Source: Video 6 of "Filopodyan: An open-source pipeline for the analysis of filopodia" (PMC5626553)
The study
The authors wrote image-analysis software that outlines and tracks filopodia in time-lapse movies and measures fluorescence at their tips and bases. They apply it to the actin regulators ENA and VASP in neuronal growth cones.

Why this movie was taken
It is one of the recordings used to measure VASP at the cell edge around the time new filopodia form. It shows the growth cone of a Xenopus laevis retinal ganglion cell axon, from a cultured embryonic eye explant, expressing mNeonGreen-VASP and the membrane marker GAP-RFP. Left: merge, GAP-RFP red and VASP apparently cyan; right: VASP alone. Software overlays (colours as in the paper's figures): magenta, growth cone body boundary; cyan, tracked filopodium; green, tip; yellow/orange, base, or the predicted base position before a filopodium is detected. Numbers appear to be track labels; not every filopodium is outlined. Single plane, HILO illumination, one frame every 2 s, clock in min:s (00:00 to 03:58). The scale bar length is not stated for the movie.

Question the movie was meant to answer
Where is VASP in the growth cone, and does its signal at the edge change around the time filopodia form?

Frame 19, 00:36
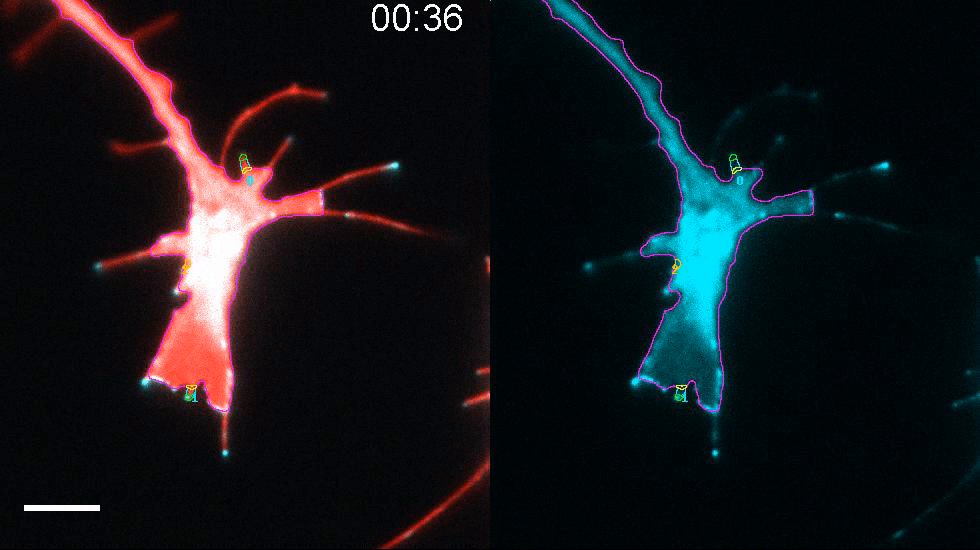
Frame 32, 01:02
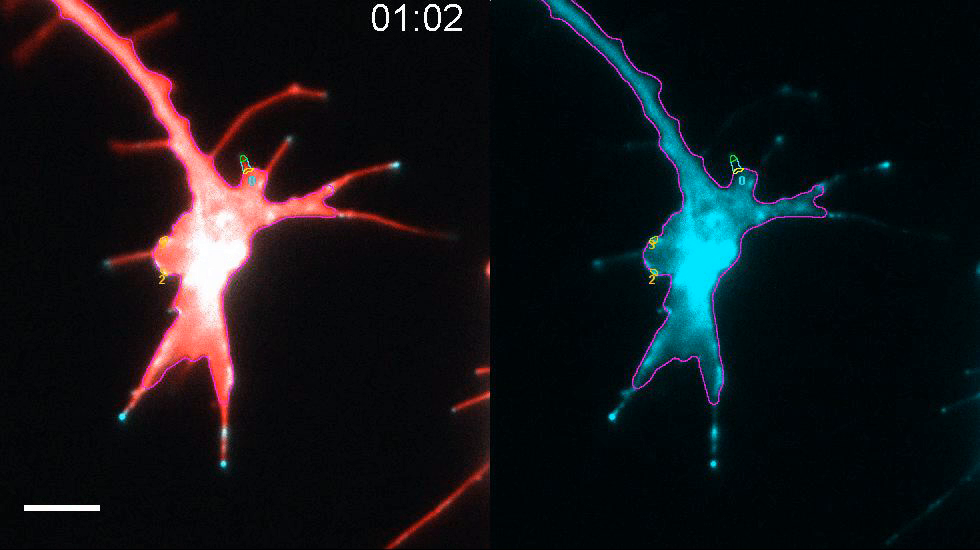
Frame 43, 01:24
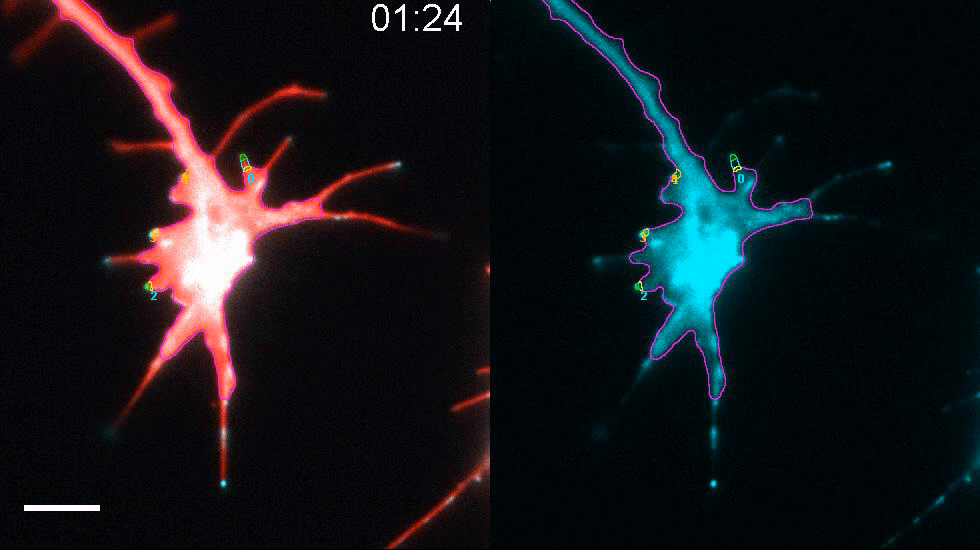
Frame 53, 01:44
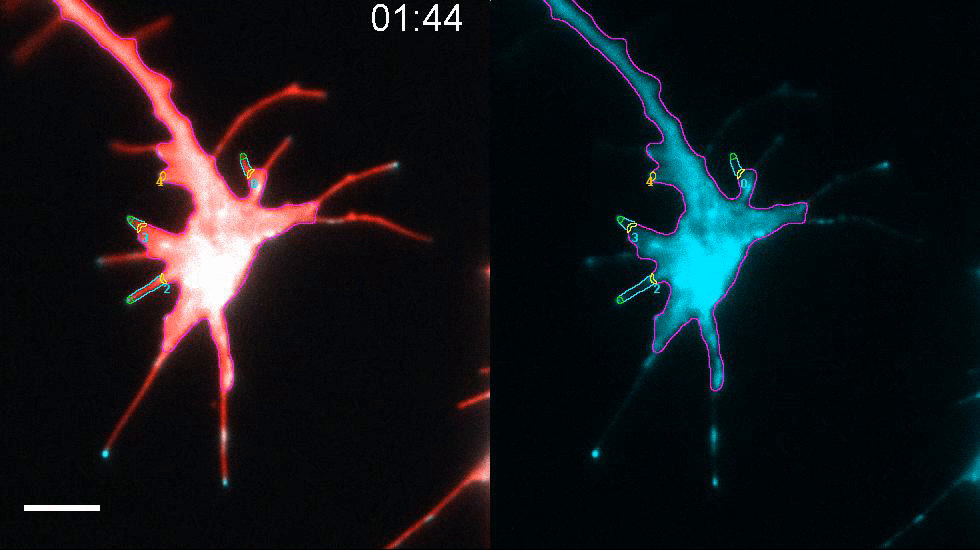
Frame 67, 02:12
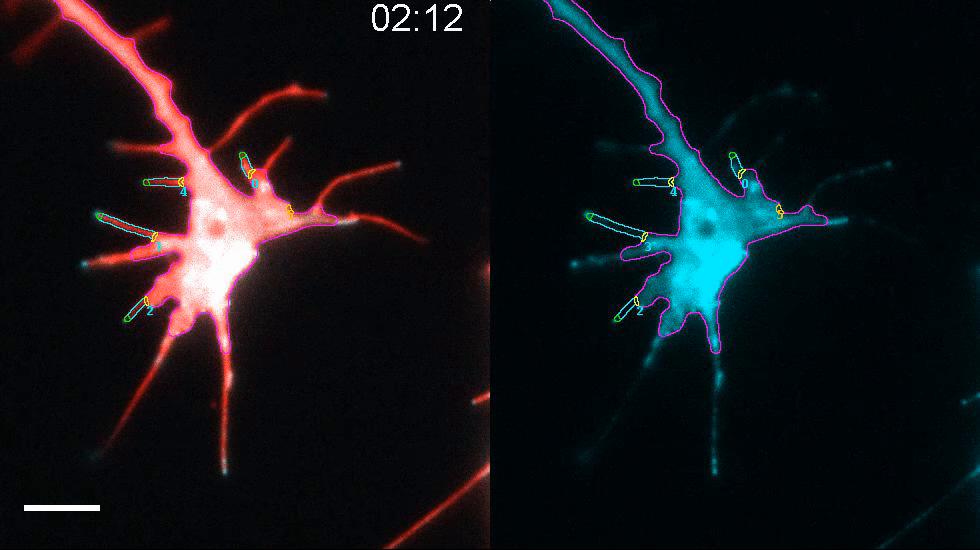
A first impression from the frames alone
Front veil and corner filopodium trade off in both directions at the same site. Frames: the corner VASP cluster creeps outward while the front veil advances (00:00-00:36). It moves clearly faster as the veil recedes and the rim VASP row is lost (about 00:38-01:02). In reverse, the corner filopodium retracts (fastest 03:22-03:28) as the neighbouring notch fills and a VASP-lined veil rebuilds (03:32-03:58). Established: branched (Arp2/3) and Ena/VASP-dependent linear actin networks can compete for actin monomers and profilin. Inference: the switch may redistribute actin or VASP between veil and filopodium locally. One growth cone gives only one cycle, and the late retraction starts slightly before the rim is bright.

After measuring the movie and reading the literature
Filopodium and neighbouring veil: opposite motions, trade-off unproven
In one growth cone a finger-like protrusion sped up at the moment the thin sheet beside it stopped advancing, but in the reverse episode the finger began to shorten about 38 seconds before the sheet regrew, and the two other fingers measured did not follow the rule, so a two-way trade-off is not established.

The two tests that decide this came out against the full claim. In the reverse episode (1 event) the filopodium starts to shorten at frame 90 (88-93) and the veil regrows from frame 109 (108-109), 38 s later; a growing veil did not start that retraction. And the tip-veil velocity correlation is not significant: r = -0.44 (p = 0.39-0.50), and -0.78 with the tip 24 s ahead is p = 0.087 one-sided or 0.17 two-sided once lags are searched. The perturbation tests cannot be run on a movie.

What is seen is real. A veil between two filopodia, lined with VASP, withdraws; its left corner becomes the tip of a long filopodium. Tip speed rises from 23 to 127 nm/s as veil speed goes from +69 to -69, and rim VASP disappears. In this single forward episode the switch is simultaneous: both curves break at frame 19. That favours the first reader, and corrects my earlier statement that the tip led. Later the tip retracts at up to 259 nm/s, and a veil rebuilds at 100-120 nm/s while the tip slows.

Two comparison filopodia do not follow. The right one, bounding the same veil, has r = -0.23 (p = 0.39-0.47) and extends at 89 nm/s while its veil corner advances. In Video 5 a tip moves about 7 nm/s as the veil advances 33 px; it then creeps out at about 15 nm/s as the veil recedes, the predicted sign but below the paper's extension threshold. Videos 1 and 8 were not measured.

Drift is small and static structures show no focus step at the fast retraction. The tip is out of focus at frames 36-47 and 60-73 and its VASP display is clipped early, so transfer of VASP cannot be judged.

The source paper treats lamellipodium retraction and tip extension as separate contributions along a continuum; Fig. 4, from this movie, shows base VASP. I found no tip-versus-veil plot in the figures viewed. Network antagonism is discussed elsewhere from genetic loss, and cooperation is argued too.

My reading, by inference (0.55), is largely separate tip and veil dynamics, opposed in this filopodium. A common mechanical event (0.18), local exchange (0.12) or a leading tip (0.10) remain open. The cause is untested, and nothing here extends beyond the three filopodia measured.

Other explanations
1) Local exchange of actin or VASP (reader), 0.12. For: simultaneous switch at f19; antagonism between assembly classes discussed in PMC7882613. Against: retraction precedes veil regrowth by 38 s; tip stalls with no veil present; right filopodium does not follow. Tip VASP did not rise as the rim emptied (20.1k at f19, 13.4k at f31) but the peak is clipped and the disc includes nearby rim, so this is weak.
2) Common event (contraction, tension, adhesion loss) acting on both, 0.18. For: f19 coincidence; left and right tips both retract at f102-106 as the right lamella collapses. Against: left-right r = 0.26, p = 0.19.
3) Tip leads the veil, 0.10. For: reverse order; -0.78 with tip leading. Against: forward switch is simultaneous; not significant after lag search.
4) Focus or tilt, 0.05. It spoils f36-47 and f60-73, not the f19-33 acceleration; no whole-field sharpness step at f102-106. Local tilt of this one filopodium cannot be excluded in a single plane.

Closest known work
Nearest: PMC5626553 (source, opened): lamellipodium retraction and tip extension as separable contributions to filopodia. Left as new: only the timing of one tip against its flanking veil in one cycle. PMC4167701 (opened, title, abstract and introduction passages): veil cycles around filopodia in fibroblasts; concerns shaft adhesions, not tip speed. PMC7882613 (opened, passages): Arp3 loss removes lamellipodia and induces filopodia via FMNL formins; genetic, not second-scale. PMC4165403 (opened, passages): Ena moves from lamellipodial edges to tips of filopodia-like protrusions when Abi:Ena binding is lost; mutant flies. PMC3065487 (opened, passages): Arp2/3 and formins cooperate in fly neuron filopodia, against simple competition. PMC13582894 (search abstract only): profilin counters Ena/VASP and promotes Arp2/3.

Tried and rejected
My first draft said the tip leads in both episodes; breakpoint fits withdrew that for the forward one. The blue-spot tracker hopped to a shaft cluster after f103, so a red/blue mask with a 9.3 px offset is used there. Video 5 blue-spot tracking jumped by 5-10 px and was replaced by a mask at the lowest threshold; the mask fails after about f74 on defocus, so its f61-75 fit (-83 px) and its f35-92 r = +0.46 (p = 0.05) are invalid and not used. f41-76 includes the first failing frames. Veil edge in Video 5 is read on a fixed ray while the body moves. VASP budget: not measurable, clipped. Not possible here: Arp2/3 inhibition, actin monomer release, 3D imaging, many cycles.

